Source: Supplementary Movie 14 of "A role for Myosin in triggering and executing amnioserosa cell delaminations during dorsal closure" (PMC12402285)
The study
The authors film living Drosophila embryos during dorsal closure and study how single cells leave the amnioserosa, an extra-embryonic epithelium, testing Myosin, caspases and endocytosis.

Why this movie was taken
To test blocked endocytosis, using dominant-negative Rab5 (UAS-Rab5DN). Probable genotype: AS-GAL4, ECad:GFP/UAS-Rab5DN (expression across the amnioserosa). In the authors' Movie 14, prd-GAL4 drives it in groups of cells marked with nuclear mCherry; no separate colour is seen here. One panel, inverted grey: darker means more signal, taken to be ECad:GFP (E-cadherin, cell junctions). Dorsal side imaged; maximum projection of confocal sections 1–1.5 µm apart, about every 2 min. Printed clock −40 to 170 min; 0 is when the two posterior spiracles first meet at the dorsal side. Scale bar 10 µm.

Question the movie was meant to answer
How do amnioserosa cells and the whole tissue behave over time when endocytosis is blocked, and do cells leave the tissue, when and where?

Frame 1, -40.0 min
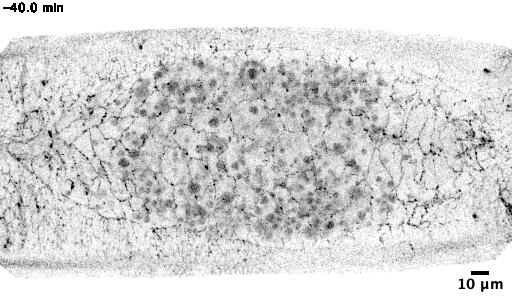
The amnioserosa, a sheet of large, flat squamous cells, still bridges a wide gap on the embryo's dorsal side, with the yolk cell beneath it and the smaller, densely packed epidermal cells on both flanks. In normal dorsal closure, actomyosin pulses shrink the apical faces of amnioserosa cells. Together with the epidermal actin cable and zippering at the two canthi, this draws the flanks to the midline, while a minority of cells delaminate into the interior. Shrinking cells must also remove surplus membrane and remodel E-cadherin junctions. Rab5 directs endocytosed cargo into early endosomes, so dominant-negative Rab5, probably expressed across the amnioserosa, tests whether contraction and cell exit depend on that traffic.

At −40 min the posterior spiracles have not yet met and the opening is broad. E-cadherin outlines large amnioserosa cells best near the two ends, but as beaded, broken lines; in the centre only fragments can be followed. This could reflect disturbed junction turnover, though early junctions are often wavy and weak signal could also break them up. The diffuse round bodies in the centre are probably autofluorescent yolk granules caught in the projection, not E-cadherin endosomes, and they hide some outlines. A single frame cannot identify a delaminating cell.

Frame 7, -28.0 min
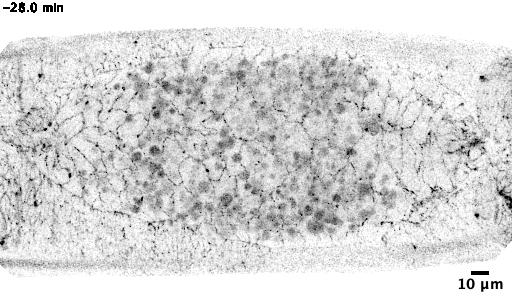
The amnioserosa stays broad over these 12 minutes, with no clear advance of the epidermal flanks, so any contraction has yet to produce visible net closure. Its central cells keep their contacts: E-cadherin now traces somewhat longer, wavy stretches of outline there, though still beaded. The earlier fragmentation was therefore partly a visibility problem rather than proof that junctions had broken down. Wavy borders suggest that these junctions carry little tension along their length, or have more membrane than their cell perimeter needs. Impaired endocytosis could favour that surplus, but young wild-type amnioserosa also has wavy junctions, so this is not yet a Rab5 phenotype.

One intense E-cadherin spot persists next to a central junction throughout. It may be a vertex or a junctional cluster; neighbours do not close around it as a rosette, so it is not evidence of delamination. The round bodies rearrange independently of the outlines, supporting their identity as yolk granules beneath the sheet. No cell can be followed leaving, although the incomplete outlines could hide one.

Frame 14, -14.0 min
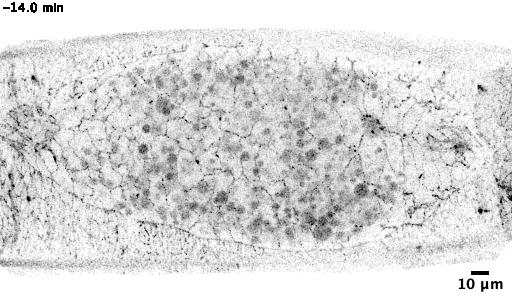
The amnioserosa is remodelling locally while keeping its overall size: its lateral borders stay almost where they were, so there is still no clear closure along most of the gap. In the centre, junctions bend, straighten and shift over a few minutes without separating. This fits continuing apical fluctuations, although the broken outlines do not allow areas to be measured, and it shows that the sheet remains mechanically active and cohesive.

In the posterior part of the sheet, some 50–60 µm in front of the presumed posterior tip, E-cadherin has gathered into a compact patch that persists, with junctions converging on it and elongated cells alongside. A strongly constricted cell or cells is one explanation, and so a possible early delamination; folded membrane, or E-cadherin retained because Rab5 traffic is blocked, could look the same. No cell is seen to disappear. Two spots in the tail epidermis on either side of the midline come roughly 8 µm closer, so the tail flanks are converging, while the E-cadherin-rich tip of the amnioserosa begins to draw away from them. The isolated central spot persists without a rosette, so a stable cluster is now more likely than a departing cell.

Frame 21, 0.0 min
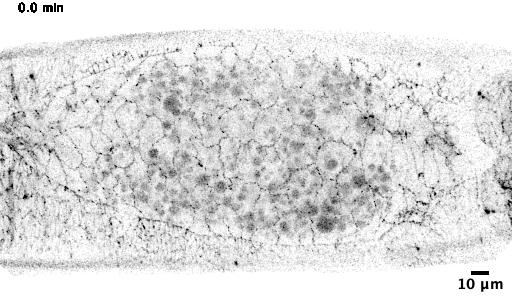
The amnioserosa is losing contact with the tail epidermis while its lateral borders hardly move. The posterior spiracle lobes now meet at the midline, which matches the authors' staging and fixes this end as posterior. From about −10 min, a pale zone without E-cadherin outlines opens between these lobes and the amnioserosa's tip, and it spans about 15 µm along the embryo by 0 min. In the study's control embryo at this stage, small E-cadherin-rich amnioserosa cells still join the tail epidermis here. Detachment is therefore the likeliest reading, although very thin or sunken tissue could also give no outlines.

At the anterior end, E-cadherin-rich, crowded cells shift outward by several micrometres and converge toward a tighter point, while curved outlines of larger amnioserosa cells become clearer beside them; zippering is not resolved.

Central junctions continue to bend and shift without separating, so the rest of the sheet stays cohesive under the probable Rab5 block. The compact E-cadherin patch in its posterior part persists, slightly looser rather than shrinking to a point. This weakens the case for early delamination there and favours folded or retained junctional material. A newly ringed round body in the centre lacks converging junctions, so it is more likely yolk-related than an exiting cell. No delamination can be confirmed.

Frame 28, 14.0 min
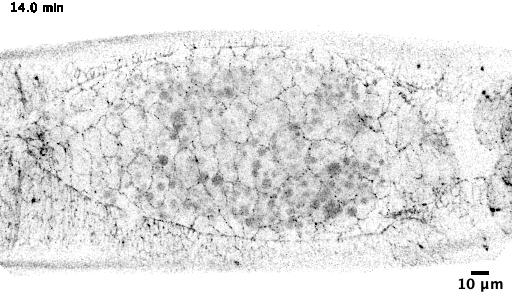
The epidermal margin is becoming organised as a smooth boundary before the gap narrows appreciably. On both flanks, scalloped or broken E-cadherin outlines align into longer, straighter lines, as expected if tension is rising along the leading edge, probably through its actomyosin cable, which is not labelled here. The borders advance only a few micrometres at most. At the anterior end, the E-cadherin-rich crowded cells move about 10–15 µm inward, farther than the nearby epidermis, and form a tighter cluster. Local contraction could do this, as could loss of hold on the head epidermis; no seam forms that would show zippering. At the posterior end the pale zone between the amnioserosa and the spiracle lobes persists, about 14–20 µm long, and the two tail spots do not converge further.

The central amnioserosa cells remain large and joined, with rounded outlines now easier to follow, partly because fewer yolk granules obscure them. The ring noted at 0 min was probably an amnioserosa cell border lying over a granule; it becomes a cell-sized outline and does not shrink. The posterior E-cadherin patch loosens and fades while its neighbours keep their contacts, arguing further against delamination there. No cell exit is visible.

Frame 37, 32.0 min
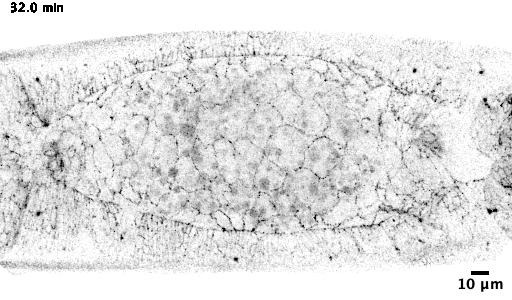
The epidermis is now beginning to close over the amnioserosa: mid-gap, both flanks advance by roughly 3–5 µm, the first clear net narrowing. Their E-cadherin margins stay smooth, and the nearby epidermal cells appear as narrow columns stretched toward the midline. This fits force from a tensed actomyosin cable and the contracting amnioserosa, without showing which dominates.

At the anterior end, the crowded E-cadherin-rich cells move about 8 µm inward, and from about 16 min a pale band separates them from the head tissue in front. The line that sharpens there and ends at an intense spot is a fold of the head epidermis, which control embryos also have. In the control, such folds meet directly at a dense canthus at this time; here the amnioserosa may be losing its hold on the head side, and zippering is not shown. At the tail, the posterior pale zone stays open, about 20 µm long.

Central amnioserosa cells remain broad, with continuous rounded borders, so any reduction in their apical area is modest. The E-cadherin patch in the posterior part of the sheet has almost disappeared without an obvious rosette, supporting resolved folding over delamination. At the free posterior tip, a second patch becomes denser, with fine lines fanning from it. Cells constricting there could explain this, as could folded or retained membrane. No cell exit can be confirmed.

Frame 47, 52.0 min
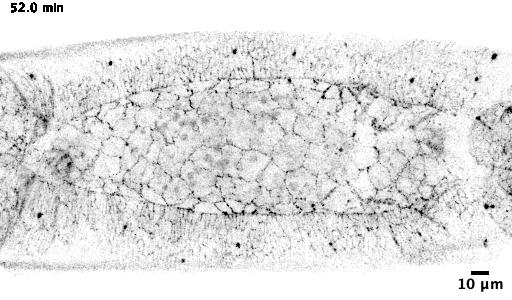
Dorsal closure has entered a fast phase: the mid-gap narrows from about 100 to 75 µm in 20 minutes, roughly 1 µm/min, as both epidermal flanks advance with smooth margins. Blocking Rab5, if effective here, has therefore not prevented net closure.

The amnioserosa contracts as one sheet. Central cells stay joined, and their E-cadherin outlines become more continuous and angular. Many look somewhat smaller, consistent with apical contraction and junctions drawn taut, although fading yolk granules also make them easier to see. Cells beside both margins are small or flattened along the border with dense, kinked junctions, probably compressed or folded as the flanks approach.

At the presumed anterior end, the E-cadherin-rich cluster moves about 5 µm further inward. The posterior patch turns diffuse, weakening the idea of cells constricting there. The pale strip nearby probably lacks underlying yolk; junctions cross it shortly before, arguing against a tear. One small dense spot between cells near the posterior end could be a vertex or a constricting cell, but no exit is confirmed.

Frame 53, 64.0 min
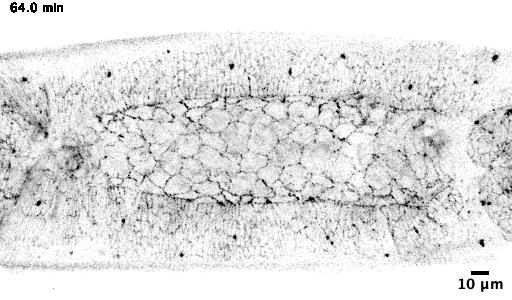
The amnioserosa and epidermis are now closing steadily: the mid-gap shrinks from about 75 to 60 µm in 12 minutes, roughly 1.3 µm/min, so the probable Rab5 block still does not stall closure. E-cadherin spots within the epidermal flanks move inward nearly as far as the margins, so whole sheets advance rather than only their leading rows.

Many central amnioserosa cells become smaller and more compact, while their E-cadherin outlines stay connected. This supports contraction shared across the sheet, probably driven by unlabelled apical actomyosin, although fading yolk haze makes cells easier to count. Short, thick junctions persist near both margins, consistent with shortening contacts concentrating E-cadherin; impaired removal might add to this.

At the anterior end, the opening narrows toward its crowded cluster, which moves about 6 µm inward. The control embryo at this time has a long, dense E-cadherin seam at each canthus; neither end shows one here, and the zone beside the tail stays open, so the flanks approach without visible zippering. Cells increasingly bridge the pale strip within the sheet, arguing further against a tear there. The small posterior spot fades without a rosette, making it a poor delamination candidate; no exit is confirmed.

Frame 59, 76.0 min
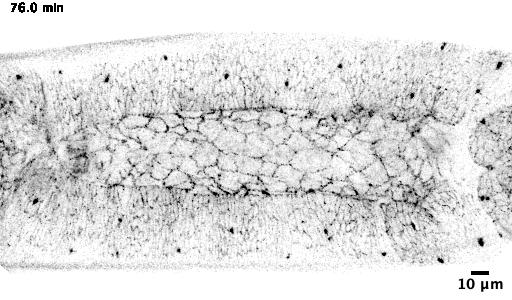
The amnioserosa keeps contracting with the flanks, the mid-gap narrowing from about 60 to 48 µm, near 1 µm/min, and it shows one possible but weak sign of cell exit. Near the middle of the sheet, an E-cadherin focus forms by 68 min beside a hazy cell, with several neighbours' junctions converging on it. It persists until about 72 min, then draws out by 74–76 min into a short, dense contact between neighbours, with no gap. A cell leaving through a point could end this way. In the study's control embryo, however, a departing amnioserosa cell visibly shrinks from a wedge to a point over about 20 minutes. Here no shrinking cell can be followed into the focus, and the hazy cell remains beside it. A brief fold or a merging of vertices is at least as likely.

Central cells become flatter across the gap and longer along the embryo, as expected when the sheet narrows mainly mediolaterally. E-cadherin-dense junctions now crowd both posterior corners, probably reflecting cell compression. Between those corners the zone next to the tail stays pale and open, so this canthus is not closing. Cells continuously span the former pale strip farther forward, ruling out a tear there.

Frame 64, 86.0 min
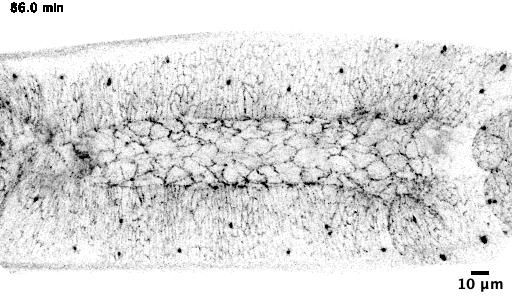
The amnioserosa keeps contracting as one connected sheet while the epidermis advances: the mid-gap narrows from about 48 to 37 µm in 10 minutes, roughly 1.1 µm/min. The probable Rab5 block still does not stall closure. Central cells keep their contacts as they get smaller. Beside both margins, E-cadherin concentrates into thick, beaded junctions, many now meeting the epidermal border obliquely. Shortening contacts would concentrate E-cadherin this way, though retention without endocytosis could add to it.

At the anterior canthus, the broad E-cadherin-rich patch condenses into a dense focus, which suggests local constriction or folding of crowded cells. A second, hazier patch appears farther forward beside the head fold. The control embryo has a pair of similar patches in the same place, so this one is probably deeper head tissue rather than constricting amnioserosa. The opening does not clearly shorten here and no dense seam forms, so zippering remains unproven.

Near one margin toward the posterior, junctions crowd around small, hazy profiles at about 84 min and stay crowded at 86 min. Constricting cells are possible; no complete rosette or confirmed exit follows. A rounded central cell nearby also changes outline, which fits a fluctuation better than loss.

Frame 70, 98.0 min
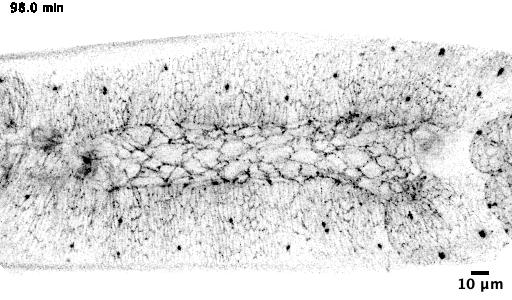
The amnioserosa and epidermis keep closing, but more slowly: the mid-gap narrows from about 37 to 30 µm in 12 minutes, roughly 0.6 µm/min, about half the recent rate. E-cadherin spots in both flanks move inward by 2–3 µm, so the epidermal sheets still advance with their margins. The study's control embryo slows almost as much at this gap width, to about 0.65 µm/min, so the slowing need not reflect the Rab5 block; crowding of shrinking cells may be enough. One margin now bows inward while its posterior corner lags by about 10 µm, and its anterior corner by less. That fits a sheet with no closing canthus at the tail.

Central amnioserosa cells stay joined and become more elongated along the embryo. E-cadherin-rich junctions remain crowded near the posterior corners, without a resolvable rosette or exit.

At the anterior canthus, the patch nearer the sheet stays folded and curved, then condenses into a focus with lines fanning from it, consistent with local constriction. The patch farther forward becomes a hazy ring, as expected of head tissue moving beneath the epidermis. Neither shows a departing cell.

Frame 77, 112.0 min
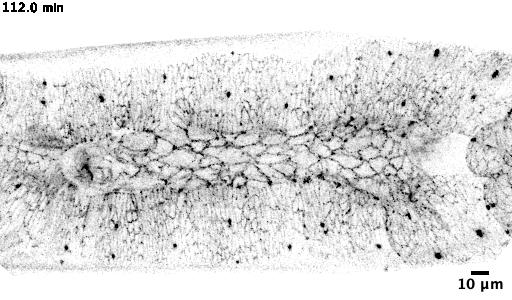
The amnioserosa appears to lose its attachment to the epidermis near the anterior canthus. Between about 104 and 108 min, pale clefts open along both margins there. One border amnioserosa cell flattens and draws away from the flank, while E-cadherin dots still mark the epidermal edge. The dense focus becomes enclosed by a rounded opening extending roughly 15 µm farther from the sheet, so whatever closure had been gained there did not hold.

Contraction pulling on weakened contacts, perhaps because Rab5 traffic is blocked, could cause this. Without depth information, sheet edges folding or sinking could look similar, but persistence to 112 min makes brief flicker unlikely. This is not single-cell delamination.

The rest of the sheet stays connected, with cells still elongating along the embryo, but mid-gap closure nearly stalls, narrowing only about 3 µm in 14 minutes to below 30 µm. The control embryo narrows by about 10 µm over the same minutes, so closure departs from normal just as the clefts open. Beside one margin, a small cell profile becomes tightly ringed by E-cadherin from about 108 min; it may be constricting, but has not disappeared.

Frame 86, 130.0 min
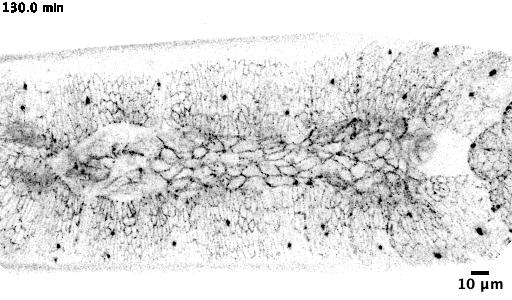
The amnioserosa is tearing away from the epidermis at the presumed anterior end, which strengthens the earlier reading of lost attachment. The clefts widen gradually, then rapidly from about 124 min, until pale spaces flank the front of the sheet. A large rounded border cell parts from one flank by 124 min, and by 130 min only folded, E-cadherin-rich strands remain where intact outlines had been, so contacts within the sheet probably fail too.

The tissues recoil: the recognisable cell network now begins over 20 µm farther back, epidermal spots nearest the rip shift up to about 10 µm anteriorly, and the local opening widens from about 34 to 42 µm. Epidermal cells beside one cleft look rounder, as if relieved of stretch. Contraction probably overcame adhesion weakened by blocked Rab5 traffic, although no control tests this.

Farther back the sheet stays connected and the mid-gap still narrows, from about 29 to 23 µm. The tightly ringed marginal cell apparently persists and opens slightly, arguing against its delamination.

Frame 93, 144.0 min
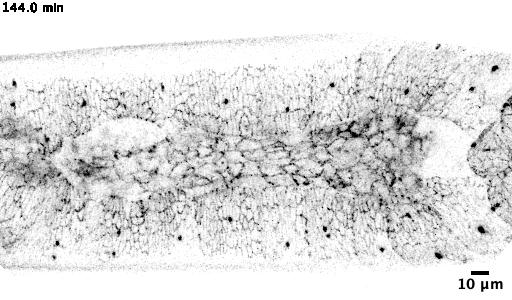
The amnioserosa continues to come away from the epidermis at the anterior torn end, now mainly along one flank. A rounded border cell there loses its outline by about 136 min. The cleft then runs roughly 8 µm farther back, leaving the epidermal edge smooth and the sheet's free edge a beaded E-cadherin line. The local opening stays about 45 µm wide, so earlier fast recoil has mostly given way to slow spreading.

Small, broken outlines reappear behind the folded strands, so at 130 min some cells were probably folded rather than fully separated. From 140 min E-cadherin outlines become thinner and more dotted across the sheet, suggesting relaxation, junction loss or sinking. The mid-gap barely narrows, and no delamination is confirmed.

At the posterior end, the pale zone between the sheet and the spiracle lobes, open since about 0 min, now measures over 20 µm as the sheet's free edge retreats from the tail. The tissue is therefore drawing in from both ends. The paired hazy patches in front of the tear are deeper head tissue by comparison with the control embryo, where similar patches approach each other at the anterior end.

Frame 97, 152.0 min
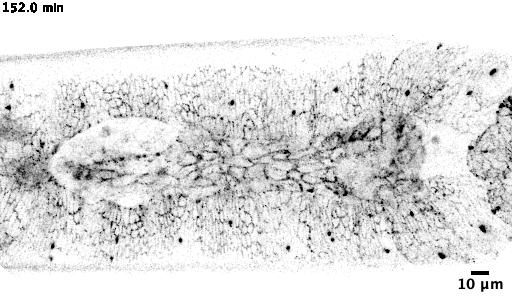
The amnioserosa is now failing in its posterior part as well as at the anterior tear. Anteriorly, the clefts along both flanks join around the remnant into one smooth-edged oval, within which cell outlines collapse by about 148 min into folded, E-cadherin-rich strands running lengthwise. The recognisable network now starts roughly 30 µm farther in. Round bodies in the pale space, yolk granules or loose cells, favour a real opening. Epidermal spots beyond its tip and those beside mid-sheet move apart by a few micrometres in all, so the tissue is still recoiling.

Toward the posterior end, a group of cells loses its outlines from 146 min, leaving a hazy area about 25 µm across by 152 min, rimmed by thick, folded junctions. Cell separation could cause this, as could sinking or bulging out of the imaged depth. Round bodies also show in the pale zone beside the tail, which supports a true opening there too. The cells between stay joined and lengthen into strands, probably under tension along the embryo, while the mid-gap no longer clearly narrows. Many outlines vanish together, without rosettes, so this is tissue failure rather than single-cell delamination.

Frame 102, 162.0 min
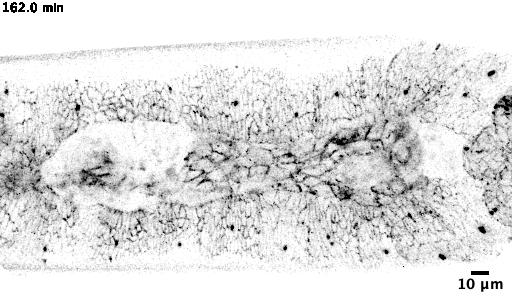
The amnioserosa's anterior remnant is now being severed from the sheet, because the last strands carrying load along the embryo give way. The long, beaded E-cadherin strand spanning the oval is intact at 154 min. By 156 min it has collapsed toward the tip, and the remnant then condenses into a clump of short, thick strands. That abrupt shortening fits a tensed strand breaking and recoiling, although sinking out of depth could contribute. Hazy tissue still bridges part of one flank, so separation is incomplete.

The connected network retreats about 5 µm, and one cleft runs roughly 10–15 µm farther along the flank. Epidermal spots beyond the tip and those beside mid-sheet move apart by a few micrometres each, so recoil continues slowly. Near the new free edge, some cells look rounder, perhaps relieved of pull.

Toward the posterior end, the hazy area persists and its folded rim stays thick. A ring-like profile at the free edge is probably internal tissue: in the control embryo a curved, E-cadherin-rich tube, probably hindgut, lies beneath the posterior amnioserosa. It does not establish delamination. The mid-gap shows no clear further closure.

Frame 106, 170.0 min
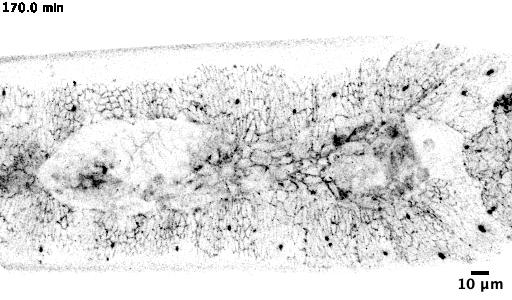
The amnioserosa ends the movie torn, with the dorsal side still open at both ends. Its network continues to unravel at the anterior tear: strands on the free edge draw into thin, lengthwise V shapes by 166–168 min, then lose that form by 170 min, leaving short, dense clumps of E-cadherin. Stretched contacts probably gave way or folded, although sinking is possible. The detached remnant compacts further, while epidermal spots near the tip drift only about 2 µm outward, so most tension there has probably been released.

Faint branching lines become visible across the anterior opening from 166 min. They could be underlying yolk-cell membrane or gut tissue, or residual membrane; they are not a restored cell sheet. Toward the posterior end, the ring-like profile blurs into a dense, folded mass with a straight free edge facing the bare zone beside the tail, which fits folding or internal tissue rather than cell exit.

No delamination has been confirmed. Under the probable Rab5 block, contraction and partial closure proceeded but tissue integrity failed, whereas the study's control embryo had joined its flanks along the midline by about 130–140 min. The comparison is one embryo with one, so reduced junction maintenance remains an inference.

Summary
The amnioserosa is a contractile sheet pulled against two epidermal flanks, so closure needs both force and lasting adhesion. From −40 to 14 min it stayed broad, with wavy, broken E-cadherin outlines partly hidden by yolk. Its posterior tip drew away from the tail: from about −10 min a zone without outlines opened in front of the spiracle lobes, about 15 µm long by 0 min, and it never closed. By 14 min the epidermal margins had straightened, suggesting rising tension, and from about 16 min a pale band separated the anterior cluster from the head. The flanks then closed at about 0.9–1.3 µm/min until 86 min as cells shrank, flattened across the gap and stayed joined. Neither end formed the dense midline seam of the study's control embryo. Closure nearly stalled from 98 to 112 min as clefts opened at the anterior margins (104–108 min); they widened rapidly from 124 min, with recoil. Outlines collapsed in the posterior sheet from 146 min, a lengthwise strand gave way at 154–156 min, and the dorsal side remained open at 170 min.

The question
The movie answers partly. Under the probable Rab5 block, amnioserosa cells still contracted together, and from 0 to 98 min the mid-gap narrowed from about 107 to 30 µm, much as in the control. The tissue then detached from the epidermis and unravelled. Cell exit remains unresolved: the best candidate, a mid-sheet focus at 68–72 min, had no shrinking cell leading into it, unlike a departing cell in the control, and a fold or vertex merger fits as well. Early yolk haze and late folding could hide exits, so neither their absence nor a reduced rate can be claimed. Other work found slower closure, poor zippering and ruffled junctions with Rab5DN in the amnioserosa (PMC3077405, PMC6291457). Here the ends failed while mid-sheet pace was near normal. One embryo, without proof that Rab5 was blocked, cannot establish cause.

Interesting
1. Failure begins at the ends, where amnioserosa meets tail (about −10 min) and then head-side epidermis (clearly by 108 min), while mid-sheet contacts hold. These interfaces may carry concentrated stress or depend most on E-cadherin and integrin trafficking. The places are fairly certain, the reason a guess, and the bare zone at the tail could be very thin tissue. Depth-resolved imaging of both adhesion systems and laser cuts at the canthi, in several embryos with controls, would test weakened attachment.

2. The mid-gap can narrow at near-normal pace without visible zippering. From 86 to 98 min this embryo and the control both slow to about 0.6 µm/min. Afterwards the control continues at about 0.7–0.8, while this one falls to about 0.2 as the clefts open. The stall may thus reflect lost attachment rather than weak contraction, or missing seams that the last stage needs. Tracking Myosin, apical area and seam length together in several embryos would separate these.

3. Epidermal cells beside the tear look rounder, with clearer outlines, at 130 and 170 min. They may relax elastically, or remodel junctions as in wound repair. Confidence is moderate, since tilt could contribute. Segmenting cell shape in depth and imaging Myosin after laser-made tears in wild-type embryos would test both.

